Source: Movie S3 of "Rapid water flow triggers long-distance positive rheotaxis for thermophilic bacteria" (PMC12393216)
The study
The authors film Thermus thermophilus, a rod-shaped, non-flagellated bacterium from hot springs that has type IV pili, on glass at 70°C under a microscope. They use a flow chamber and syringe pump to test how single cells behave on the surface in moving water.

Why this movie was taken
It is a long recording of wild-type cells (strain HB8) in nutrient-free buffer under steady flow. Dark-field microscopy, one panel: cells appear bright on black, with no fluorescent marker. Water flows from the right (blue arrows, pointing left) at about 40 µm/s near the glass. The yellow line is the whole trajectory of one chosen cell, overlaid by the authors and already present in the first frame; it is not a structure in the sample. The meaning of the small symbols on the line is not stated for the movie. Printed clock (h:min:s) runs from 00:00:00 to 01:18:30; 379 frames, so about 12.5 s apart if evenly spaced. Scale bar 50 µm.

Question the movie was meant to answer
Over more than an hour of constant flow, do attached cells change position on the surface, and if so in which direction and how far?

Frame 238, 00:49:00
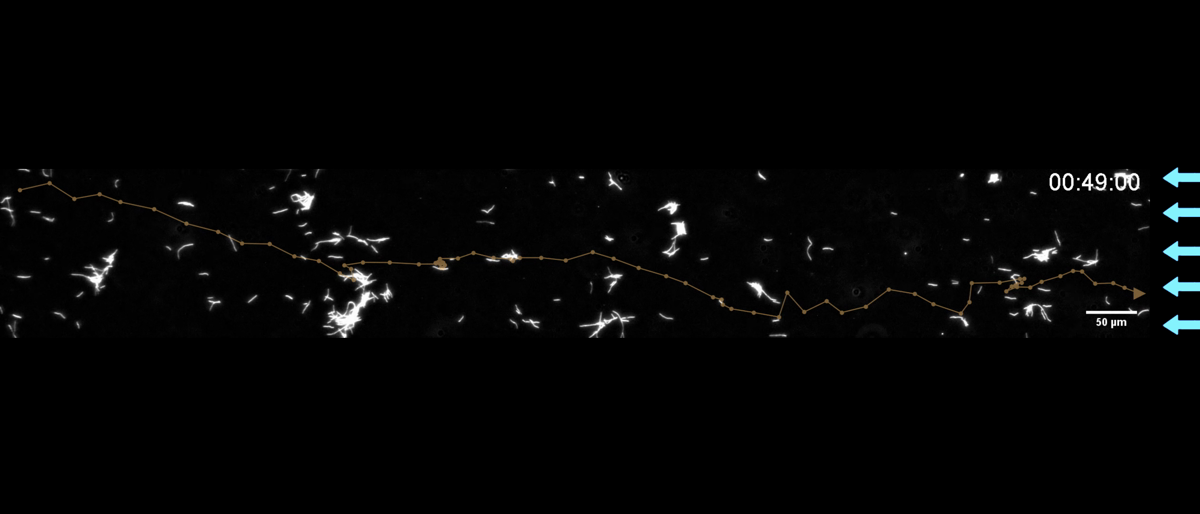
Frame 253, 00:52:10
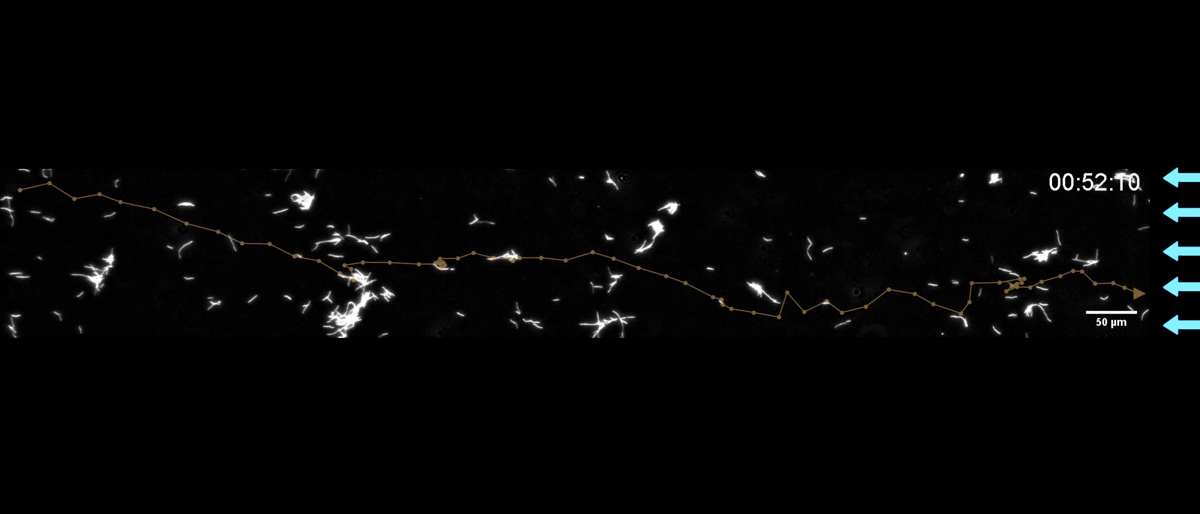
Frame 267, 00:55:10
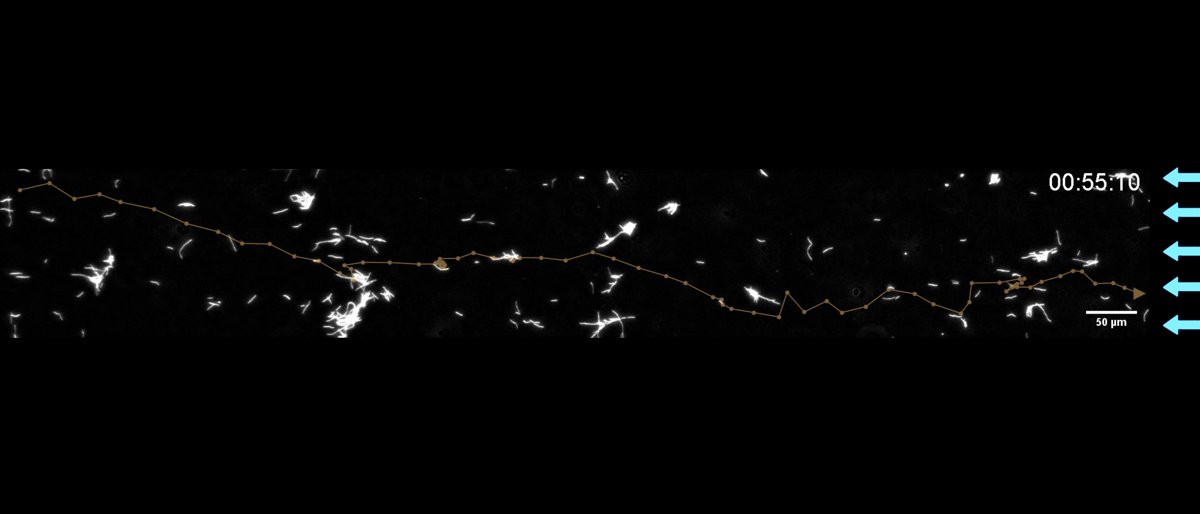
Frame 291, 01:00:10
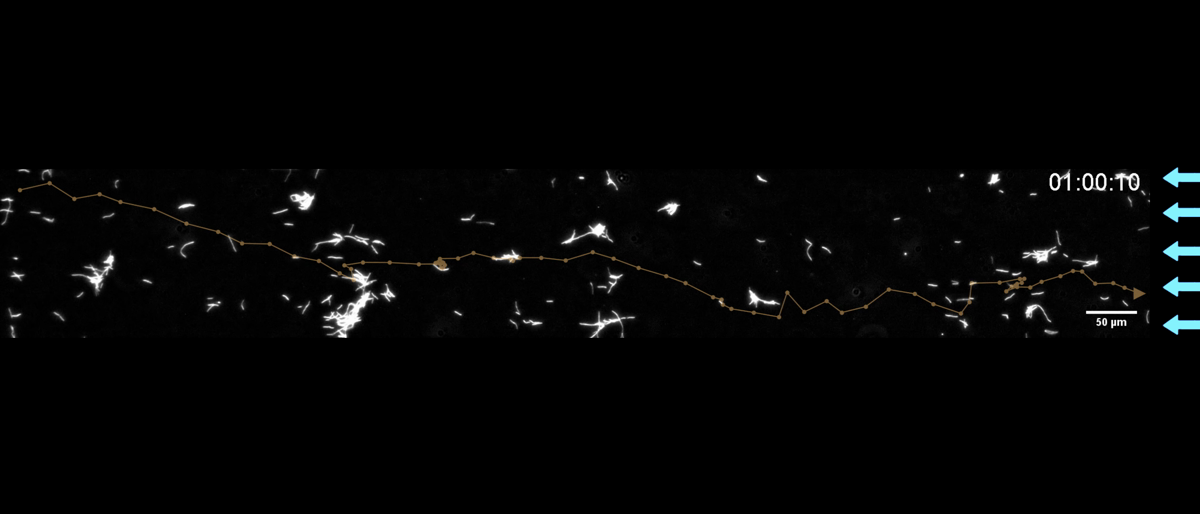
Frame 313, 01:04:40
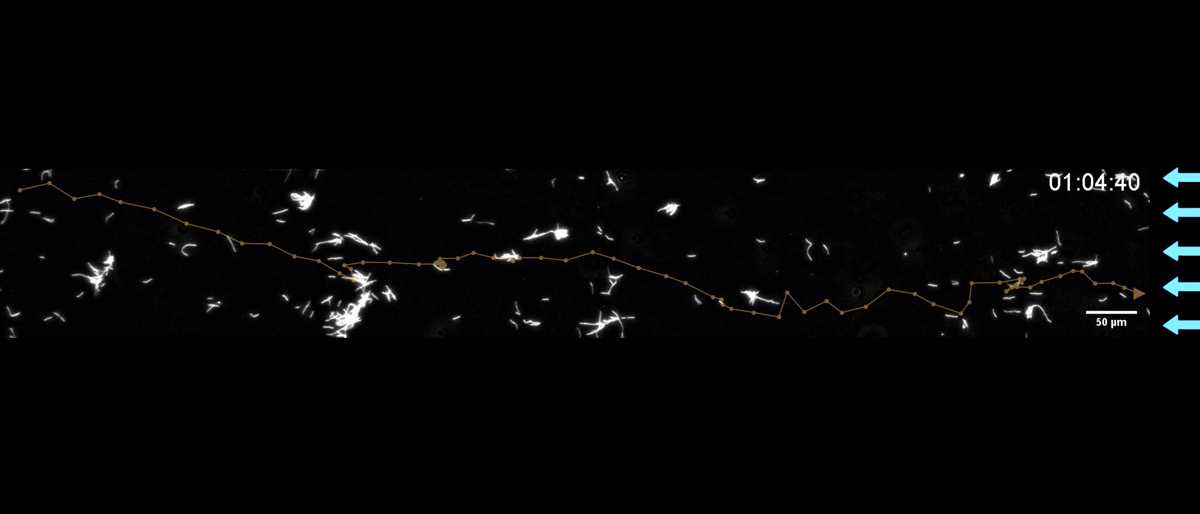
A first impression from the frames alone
A rod immobile for over 40 minutes starts pivoting about its middle, repeatedly turning crosswise, without being carried downstream. From about frame 55 to frame 227 this roughly 10 µm rod keeps one place, with only small changes in its oblique angle. In the later sampled frames it lies along the flow (238), oblique (253-267), nearly crosswise (281), tilted the opposite way (291-313), flow-aligned again (325-336), steep (346) and crosswise at the end (368-379). Its centre wanders by only about 3 µm. A rod held by one pole should act as a weathervane and settle along the flow, so a hold near mid-body, or opposed pulls from both poles, is more likely (inference). One end looks dimmer at frame 281, so it may tilt off the glass. The chain beside it does not turn, so a general flow disturbance is unlikely. The notes call this rod stationary, but its turning could be a hidden form of pilus activity that displacement measurements miss, and its late onset suggests attachment or pilus activity can switch on after long rest.

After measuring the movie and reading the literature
Stuck bacterium spins two full turns in place
One rod-shaped hot-spring bacterium that had stayed put on glass for most of an hour began to turn in place in one direction, made just over two turns in steadily flowing water, then slowed and stopped crosswise to the flow; what turned it was not tested, and pulling by its pili is only the favoured guess.

What could not be tested comes first: no movie here follows a pilus-less or retraction-deficient strain for an hour, the pili of this cell are unlabelled, flow is never stopped, and frames are 10-20 s apart. The result is one event in one cell.

The first reader saw a resting rod take different angles late in the movie and proposed pivoting about its middle. The pixels show something cleaner. Tracked frame by frame, the rod keeps its place and wobbles within about 40 degrees until about frame 264. From frame 276 to 314, about eight minutes, it turns 610 degrees, 95% of steps counterclockwise. It then rocks, still gaining 135 degrees, and ends crosswise. In all it makes about 2.2 turns.

This cell is bent, and its convex side passes through every direction in order, twice, which removes doubts about swinging, rolling or swapped ends during the main run. The fitted pivot then lies about 1 um from the centroid of an 11-um cell; before onset a weaker fit puts it about 2 um along. Nothing touches the rod at onset, and the neighbouring chain keeps its angle within a few degrees. It is the only one of 130 tracks above 300 degrees; four others exceed 200, including a clump that made a half turn, so partial turning is not unique.

The reader's onset is about 40 frames early, and much of the crosswise dimming is lighting, since other crosswise rods dim too, though less than this one.

What drives it? Steady flow past a fixed pivot should give a resting angle (inference). Thermal steps could be this large, but the excursion, 822 degrees, exceeded all 5000 sign-flipped walks, maximum 576. An active pull is favoured, and the source paper shows working pili at both poles of horizontal cells. Movie S5 barely tests this: none of 27 stationary mutant tracks turned more than 56 degrees, but no wild-type rod did so in place there either. Whether pili switched on or a second anchor let go is open.

The paper scores displacement and the flapping of vertical cells. I found no turning of horizontal cells in its text, in Figs 1 and 2, or in the supplementary legends; Figs 3-5 were read as captions only. The nearest published idea is rotation of tethered Mycoplasma ghosts around a loose pivot. The turning is well measured; its cause is a guess.

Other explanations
(1) Brownian turning on a freed mid-body pivot, about 20-25%. For: a near-central hold feels little flow torque, and a free 11-um rod in hot water should diffuse tens of degrees between frames (my estimate), so step sizes are thermally possible; the later rocking phase looks like this. Against: 95% of 38 steps share one sign, and 822 deg exceeds all 5000 sign-flipped walks (max 576), though steps may not be independent.
(2) Passive flow-driven rotation by uneven local flow or a body that tilts as it turns, about 15%. For: the cell is bent and held slightly off-centre, other cells are near, and the extra dimming (44% against 16-32% in other rods) leaves some tilt open. Against: steady flow should give a resting angle (inference); the chain about 20 um away did not turn; nothing touched the rod at onset.
(3) Replacement, rolling or 180-deg tracking error, under 2%: excluded by the convex-side marker and continuous track. A 360-deg alias is unlikely given the smooth acceleration.
(4) Pole anchor acting as a weathervane during the spin: excluded by the fitted pivot.
(5) Drift or repeated frames: excluded.

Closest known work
Nearest opened: PMC6068192, tethered Mycoplasma mobile ghosts turn continuously at about 2 turns/s as linear gliding legs push around a fluid pivot. Same: a linear motor plus a loose anchor gives in-place rotation. Differs: other motor, permeabilised cells, about 600 times faster. What is left as new: one multi-turn, one-way, in-place rotation of a horizontal, piliated, non-flagellated rod under flow after long rest; the pilus cause is untested.
PMC5385500 (opened): P. aeruginosa pilus slingshots, single reorientations during jumps.
PMC6787227 (opened): simulated twitching in shear; cells are rotated toward an orientation, not through repeated turns.
PMC12024867 (opened): the group's Thermus pilus review; flapping of vertical cells and alignment by flow.
PMC4263163 (opened for keywords, no match): P. aeruginosa slingshot; abstract only in a check.
PMC6855561 (not opened; listing): rotation of surface-attached cells by flagella, a different motor.

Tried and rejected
'Tilts one way then the other' was replaced by continuous rotation once every frame was tracked.
Search for other spinners in S3: four other tracks exceed 200 deg (272, 242, 219, 205), of either net sign. On inspection the 272 track lies next to the scale bar and translates, the 242 track is a short rod near a cluster, the 219 track is a clump of two or more cells that turned about half round (+204) before becoming a chain, and the 205 track swings both ways. So partial turns are not unique to the target; only the multi-turn run is. The linker (3.5 px per frame) would lose fast or pole-pivoting cells, so 1 of 130 is not an incidence for all cells.
A C-shaped rod at (1105,298) stays in place and turns slowly (178 deg range, net -42).
S5 wild type: one 289-deg track moved 8.6 um and is 3.5 um long, so not counted.
S1, S2 and S4: few real stationary rods; zero-range tracks are printed text. S4: largest range among stationary tracks 66 deg in buffer, 63 in growth medium.

